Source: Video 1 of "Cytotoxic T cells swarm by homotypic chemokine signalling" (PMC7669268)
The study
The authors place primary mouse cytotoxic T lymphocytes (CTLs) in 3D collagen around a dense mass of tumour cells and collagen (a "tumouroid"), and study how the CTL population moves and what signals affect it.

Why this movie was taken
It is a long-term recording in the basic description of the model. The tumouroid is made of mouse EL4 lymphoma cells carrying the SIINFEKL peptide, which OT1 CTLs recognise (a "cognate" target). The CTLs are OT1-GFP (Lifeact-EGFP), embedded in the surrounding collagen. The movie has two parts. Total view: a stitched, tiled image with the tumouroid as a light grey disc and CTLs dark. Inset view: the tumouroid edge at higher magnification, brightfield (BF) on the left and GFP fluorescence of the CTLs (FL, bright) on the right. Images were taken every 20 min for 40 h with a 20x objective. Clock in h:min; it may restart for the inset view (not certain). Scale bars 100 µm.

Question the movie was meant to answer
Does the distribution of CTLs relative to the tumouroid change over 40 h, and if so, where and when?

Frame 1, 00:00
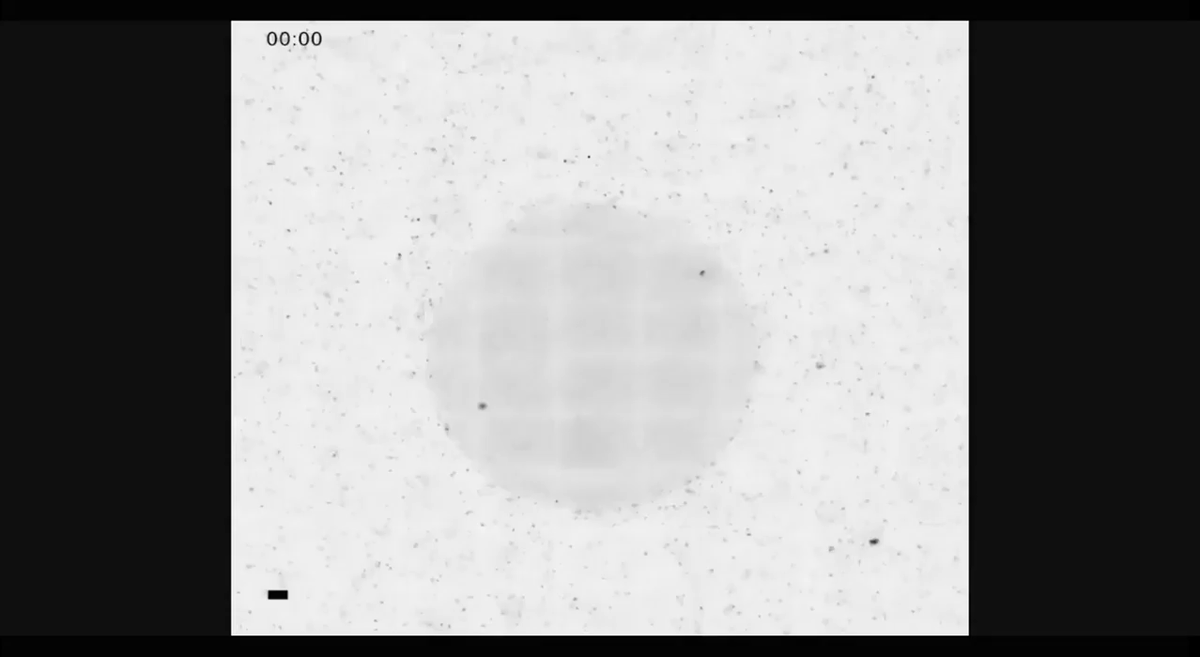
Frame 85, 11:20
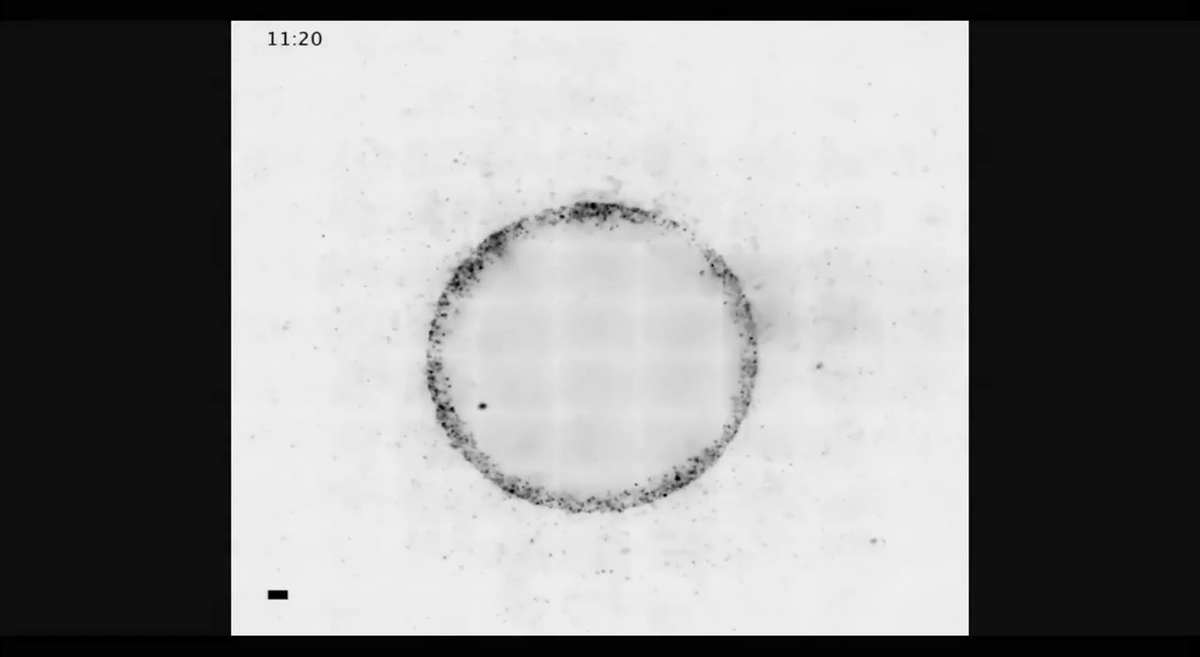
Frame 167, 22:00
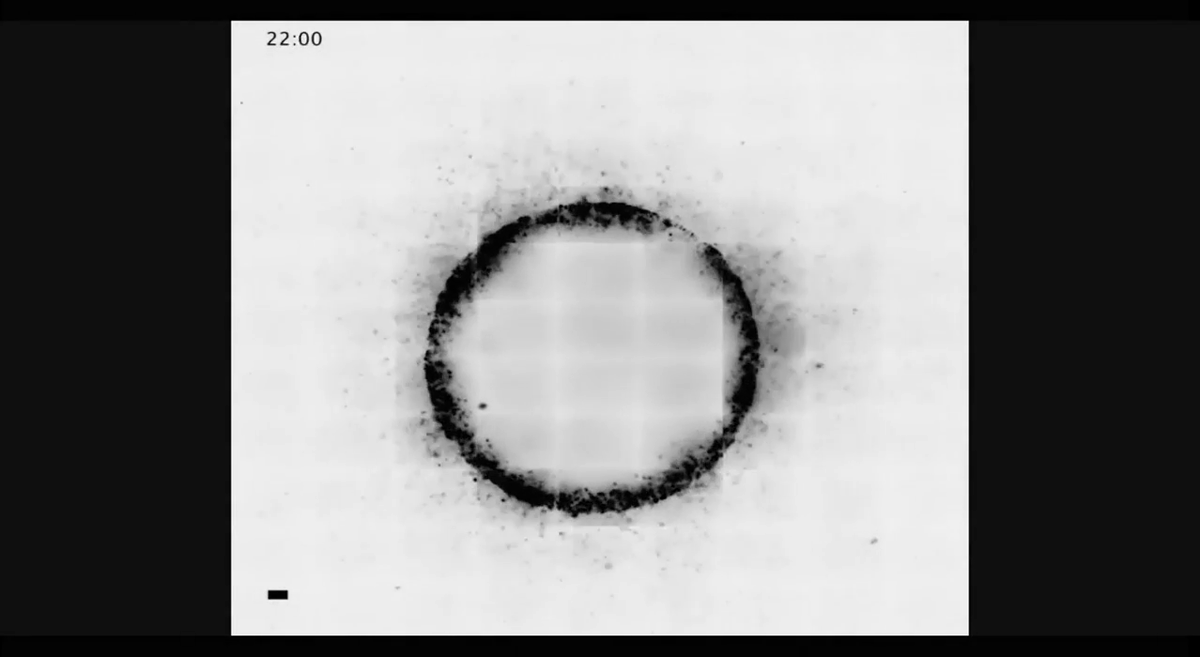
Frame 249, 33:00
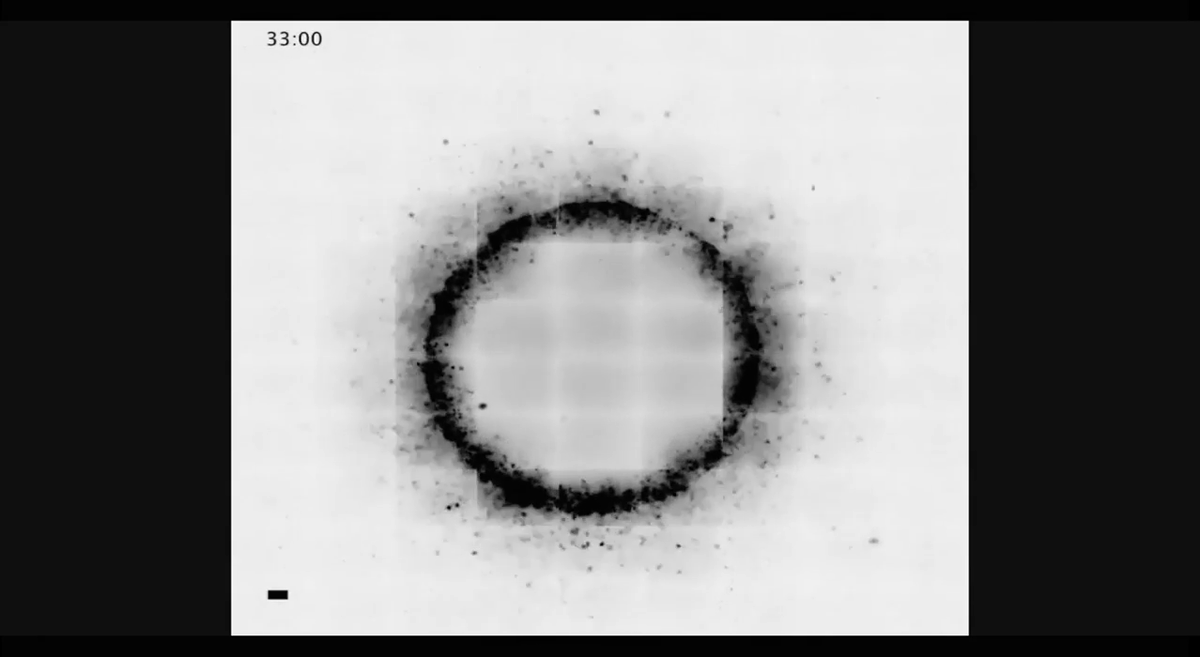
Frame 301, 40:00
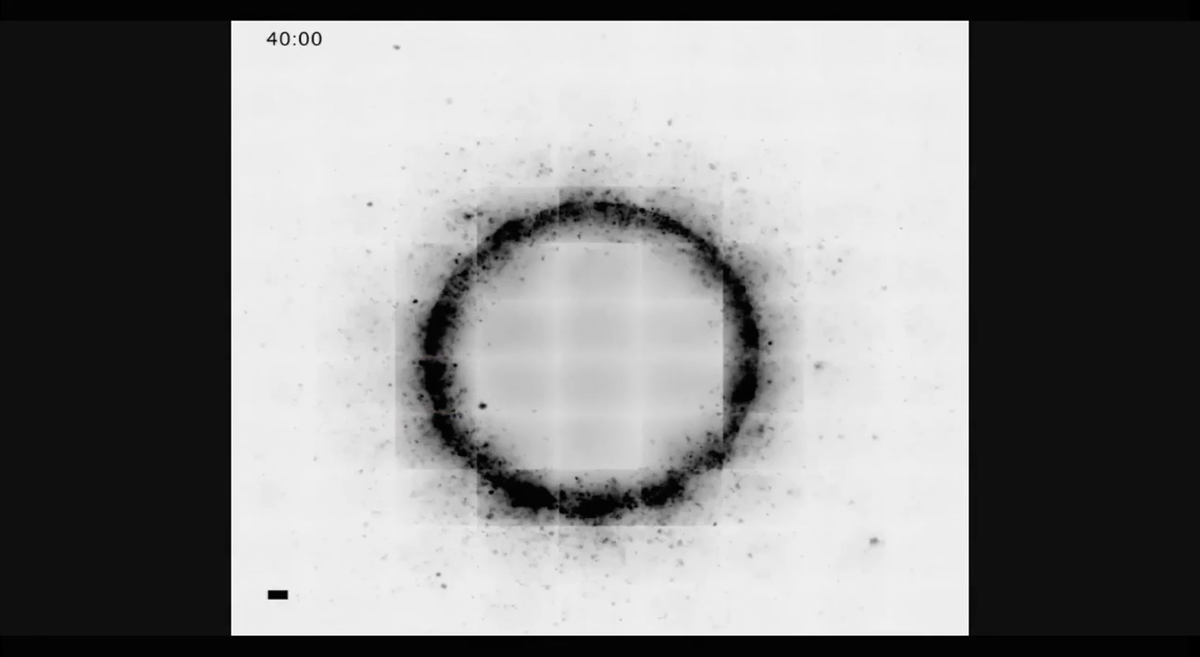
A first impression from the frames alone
CTL build-up accelerates after the first contacts, although few visible CTLs remain in the collagen. Seen: a few CTLs line the margin at 2:20, the ring is nearly complete by 4:40, and shell signal then climbs more steeply to a dense band by 17:20. Over the same hours the visible collagen pool shrinks, so simple trapping of nearby wanderers should have slowed. Knowledge: stimulated CTLs secrete CCL3 and CCL4, which attract other CTLs (PMC10626425). Inference: early engaged CTLs recruit more CTLs from beyond the view or focal plane. Division of activated CTLs or brighter GFP per cell could give the same curve.

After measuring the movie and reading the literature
T-cell ring brightens faster; cause unresolved
In one film the glow of killer T cells around a tumour mass builds up faster and faster for about 13 hours, but the film cannot tell whether cells arrive faster or whether each gives more light, and the paper already shows by other tests that engaged T cells call in more.

Whether killer T cells arrive at an ever faster rate cannot be settled from this film. That needs cells counted with a constant label, followed in 3D, with a dye for division; none is present.

What can be seen is a ring of fluorescence that brightens at an increasing rate. Its slope rises from 1.35 grey levels per hour in the first three hours to 7.4 between 9 and 17 h, on all four sides, with almost no clipped pixels to 12 h. One static object is steady from 4 to about 13 h, although it drifted earlier and two other references failed.

Brightness is not cell number. Resolvable spots appear more slowly with time, 36 per hour at first and 9 per hour by 13-17 h, while median spot height rises about fourfold between 2 and 12 h. Isolated objects in the magnified view trend brighter, in small and uneven samples. I tested crowding by simulation, and the answers conflict: counts ask for much brighter cells, median height for modestly brighter ones, and ring texture for no brightening at all. I therefore withdraw brighter cells as the leading cause and leave it level with accelerating arrival.

The collagen does empty, but video compression exaggerates it; at the sharp frames distant cells fall from 502 to 239 by 4 h and to 115 by 20 h. By 4 h the ring has gained more signal than all visible collagen spots held at the start, so unseen cells, more light per cell or division must contribute.

In both other recordings measured, Videos 2 and 9, the ring builds up only with antigen, and steepens less. The paper's attraction simulation accumulates at a falling rate, and several of its swarming indices flatten, though the CAR T index climbs almost steadily. Feedback recruitment thus neither requires a convex curve nor is shown by one.

The reader's inference is the paper's main conclusion, stated in its abstract and drawn as Figure 7. Its support is independent of this curve: directed tracks, a CCL3 gradient, and weaker gathering of CTLs lacking CCR5. PMC10626425 builds on it. What remains here is a caution: Video 1, filmed on a different instrument from the confocal wells, mixes the number of cells with the light that each resolvable object gives.

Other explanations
1. Arrival rate itself accelerates through CCL3/CCL4 recruitment: about 35% as main cause. For: the paper demonstrates homotypic recruitment by tracking, conditioned medium and CCR5 loss; texture in a check fits more cells at constant brightness; Video 2 cognate ring speeds up modestly (3.3, 2.9, 4.8, 4.0, 5.1, then 1.8 per h); CAR T ring rises 0.1 per h at first, then 2.3-3.2. Against: resolvable counts slow; swarming indices mostly flatten, though the CAR T index rises almost steadily. The index measures distribution over the well, not arrivals.
2. Stacking of cells and out-of-focus haze in widefield: about 15%. It would raise spot height without brighter cells; not testable without 3D.
3. Division: about 10% before 17 h. Needs a division dye; not testable.
4. Random wandering and trapping only: under 5%. Refuted in the paper's system by directional tracks, not by this movie.
5. Display artefact: under 5% after 4 h. Compression does exaggerate the emptying of the collagen.

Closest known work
PMC7669268 (opened, the source): same system, same inference; its evidence is tracking, conditioned medium, CCR5 loss and simulation rather than the Video 1 curve. PMC10626425 (opened): stimulated OT1 CTLs need new transcription to recruit others, and it describes chemokine secretion as allowing non-linear recruitment; no accumulation curve of this kind in the passages read. What is left as new is only a caution: Video 1 brightness is not a clean readout of cell number. Four keyword searches found nothing closer and were not exhaustive.

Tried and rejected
Saturation (to 12 h), late exposure change and a one-sided effect: rejected. Supply from visible in-view spots alone at constant brightness: rejected by mass balance. My own first reading, that brighter cells are the leading cause at about 60%, was withdrawn: the repeated crowding simulation gave conflicting answers. Single-cell tracking was abandoned at 20 min intervals. Two of three static references were unusable.

